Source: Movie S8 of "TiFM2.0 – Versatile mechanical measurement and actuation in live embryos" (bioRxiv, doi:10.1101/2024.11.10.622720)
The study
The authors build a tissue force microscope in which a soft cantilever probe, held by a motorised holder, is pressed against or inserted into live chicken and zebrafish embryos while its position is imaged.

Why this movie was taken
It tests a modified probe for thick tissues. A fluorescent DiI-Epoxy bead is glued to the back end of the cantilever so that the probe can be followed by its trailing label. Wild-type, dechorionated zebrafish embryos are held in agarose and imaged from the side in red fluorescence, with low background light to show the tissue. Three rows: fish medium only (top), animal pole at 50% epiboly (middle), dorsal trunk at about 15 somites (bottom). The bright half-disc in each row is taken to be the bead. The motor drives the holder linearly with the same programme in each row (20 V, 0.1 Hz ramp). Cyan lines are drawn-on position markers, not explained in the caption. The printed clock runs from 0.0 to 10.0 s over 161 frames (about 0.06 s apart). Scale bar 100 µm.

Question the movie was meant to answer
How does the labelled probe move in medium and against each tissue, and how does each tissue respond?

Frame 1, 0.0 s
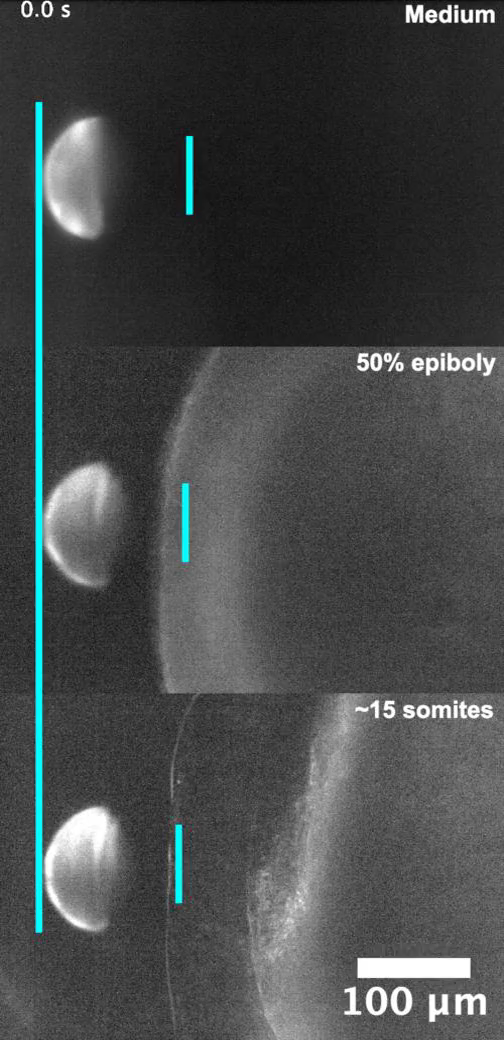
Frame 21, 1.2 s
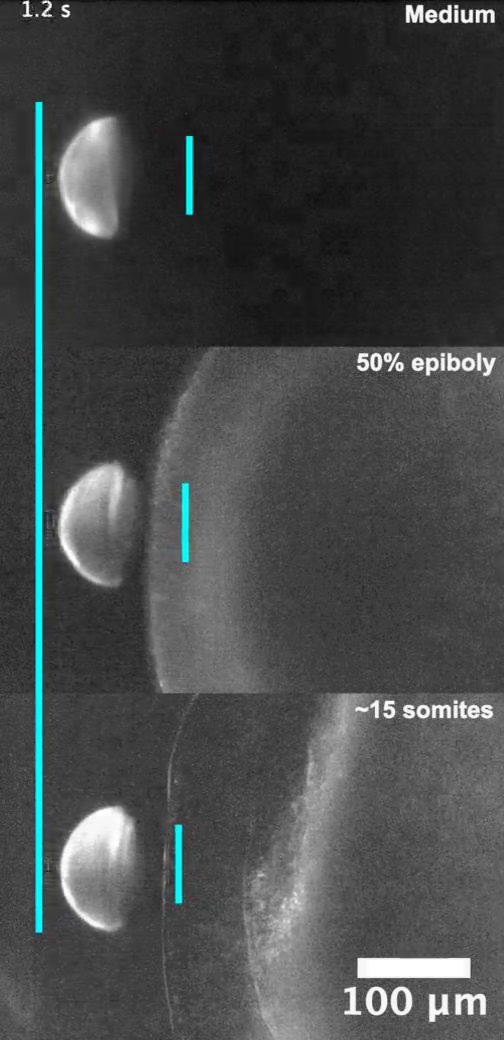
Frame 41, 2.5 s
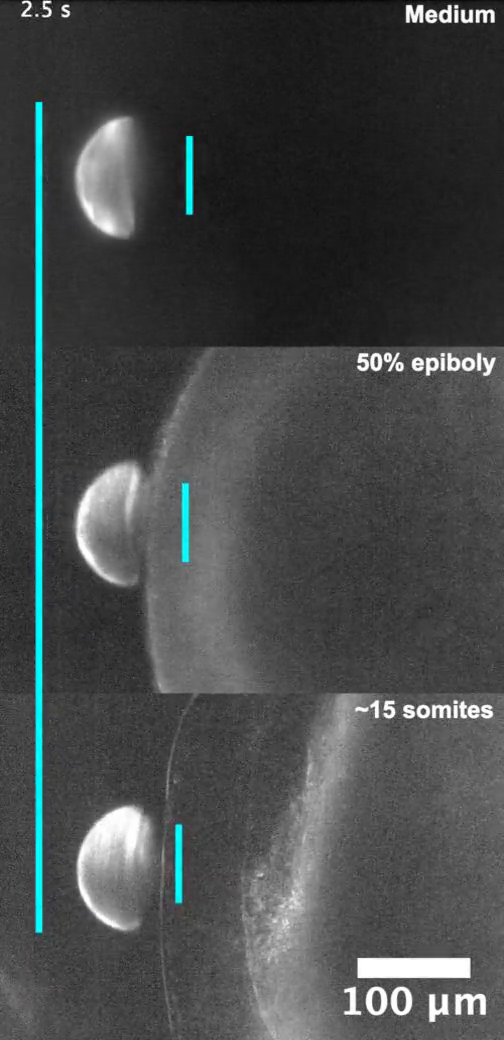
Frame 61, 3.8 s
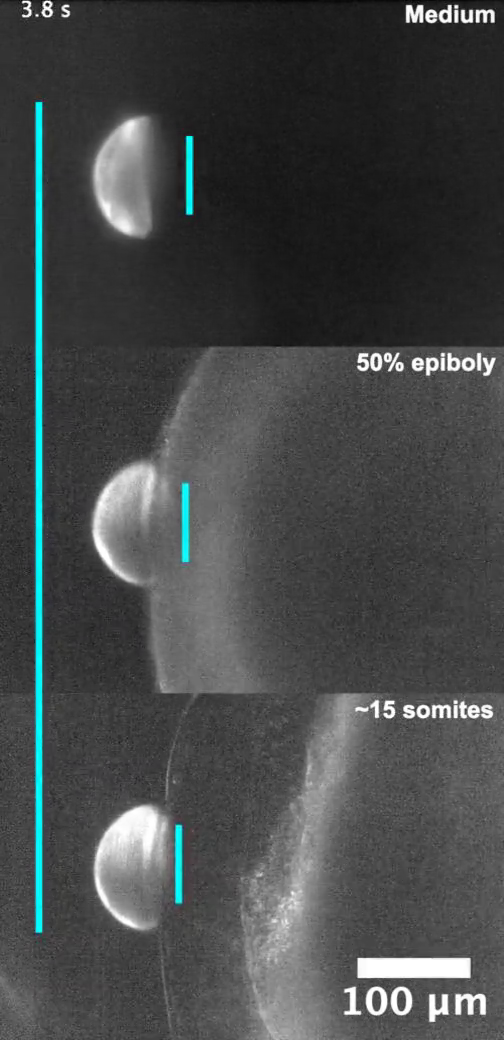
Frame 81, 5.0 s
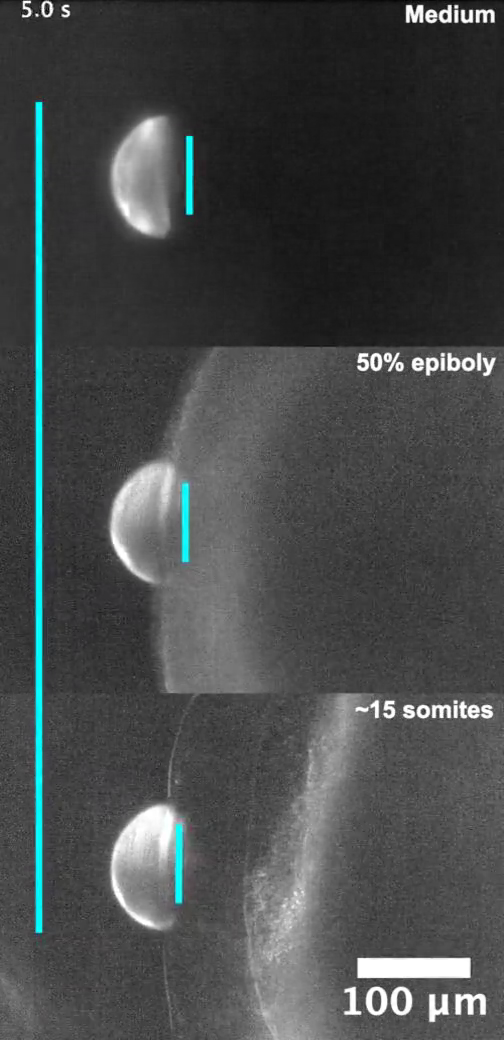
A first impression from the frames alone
Both embryos creep toward the approaching probe, then reverse. Seen: the blastoderm surface beside the bead moves about 7-8 µm against the bead's travel by 1.2 s, less toward its edges. The trunk moves less, also most near the bead, and both slow over about 3-4 s. Inference: a 0.1 Hz ramp lasts 10 s, the length of the movie, so frame 1 may directly follow the fast return of an earlier cycle. The creep would then be the slow part of tissue or agarose recovery, captured without a separate unloading recording. The zero-load position would be wrong if taken from frame 1. Alternatives are adhesion to the retracted probe, suction from the returning holder, or settling in the agarose.

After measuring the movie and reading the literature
Embryos still springing back when the recording starts
When this pushing test starts, both fish embryos filmed (2 of 2) are already drifting 2-10 µm toward the probe and slowing over seconds before they are pushed away, most likely because they are still recovering from an earlier push that the recording does not show.

What cannot be tested comes first: no frame shows a push before this recording, so the cause below is inferred. The motion itself is seen in both embryos (2 of 2).

Before the probe pushes them, the embryos move toward it. At 50% epiboly the surface beside the bead moves left about 9 µm, 6-7 µm of it within 1.2 s, slowing from 8-10 to 1-2 µm/s; all 7 clear surface patches do so, then turn near 2.7 s and are driven 39-56 µm right. In the trunk the outer line moves 2-3.5 µm (3 of 3 patches) and the granular layer 3-5 µm (6 of 6), turning near 4.2 s. A static feature outside the embryo stays within about 0.6 µm, and beads in all three rows move the opposite way together, so drift and registration are excluded. Deep yolk lacks usable texture; an apparent opposite motion there proved to be shading. How far the creep reaches inside is unknown.

The likeliest cause is unfinished recovery from an earlier push. In the last frame of the trunk row, bead light is smeared back along the path to the starting line while the bead dims: an abrupt return, as in a sawtooth. This is one row of three. At frame 1 the bead is already ramping. The early displacement resembles a small copy of the later push, a nearly uniform 15-18% in epiboly and a looser 6-12% in the trunk. Any force at the probe could give that shape, so direction and decay matter more: suction or adhesion should relax away from the approaching probe. The decay is roughly exponential, about 1-2 s, but the value depends on the window and one trunk patch is equally well a line over the first 25 frames. Flow around a loosely held embryo may contribute, and tissue viscoelasticity is not separated from yolk or sliding in the well.

The paper does not mention this in zebrafish in the passages read; Fig. 8 labels 0.0 s as beginning of loading and plots bead travel. It reports the same kind of effect in chick, with 1-5 s fast recovery. Quail tissue shows under 0.2 s then 1.3 s, and zebrafish blastoderm recovery is known from micropipettes. The physics is ordinary.

The practical point is modest. Taking frame 1 as the unloaded position would be wrong by about 6-9 µm in this epiboly embryo and 2-5 µm in this trunk. By the turning point the fits suggest about 1 µm or less (inference), and the paper's comparison uses bead travel. Recording the first contact, and pausing before each ramp, would settle it.

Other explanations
1. Recovery from another recent manipulation (different voltage test, manual positioning) rather than the same cycle: about 12%. For: embryos were loaded at 10, 30 and 50 V (Fig. 8 legend). Against: a roughly 1 s decay caught at frame 1 in 2 of 2 embryos needs release just beforehand, which a sawtooth supplies.
2. Medium or meniscus flow left by the returning holder dragging the loosely held embryo: about 9%, and may contribute to the main explanation. For: open well, little medium. Against: the probe already moves right, and tissue moves opposite to it for over 2 s. Not testable here: no tracer in the medium.
3. Adhesion or suction to the retracted probe: about 2%. Against: the pull should weaken as the bead approaches, so tissue should relax right.
4. Settling in agarose, stage drift or active movement: about 1-2%. Against: static feature fixed, decay starts at frame 1 in both embryos.
5. Tracking, compression or display artefact: under 1% for the textured surfaces (visible by eye; survives band-pass). It does explain the deep textureless patches.

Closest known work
Nearest: the source paper (opened): chick tissue recovers with a fast 1-5 s term after probe retrieval, and near/far from the probe. Same kind of effect; chick, deliberately unloaded.
PMC7487363 (opened passages): quail tissue under magnetic torque, under 0.2 s response then exponential creep with 1.3 s, in creep and relaxation. Very similar timing; different animal, scale and method.
PMC8055543 (opened passages): zebrafish blastoderm creep and recovery by micropipette, about 3 min load. Same tissue and idea; different load and timescale.
PMC6479902 (opened passages): zebrafish compressed by cantilevers; treats viscosity as negligible for steps at 1 s intervals. No recovery between ramps in the passages found.
PMC10259510 (opened passages): first TiFM in chick; no seconds-scale recoil in passages read.
Left as new: only that 2 zebrafish embryos in this assay are still moving at the labelled start of loading, with size and approximate timing.

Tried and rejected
Gradient-edge tracking beside the bead jumped to the cyan line and bead; replaced by patch correlation. Patches e470 and trL800 were captured by bead or marker and dropped; e445 and e620 were left out of the shape test because the bead later covers them, and trG950 because it lost the late push. Deep-yolk tracking, meant to separate whole-embryo sliding from local indentation, failed its positive control; one patch with opposite motion was retested with band-pass and proved to be shading/fixed pattern. A return ghost in frame 1 and a smear in the medium and epiboly rows were sought and not found. 'Agarose recovery' is weakened: the embryo sits in an open dug well. Searches in checks returned mostly unrelated work.

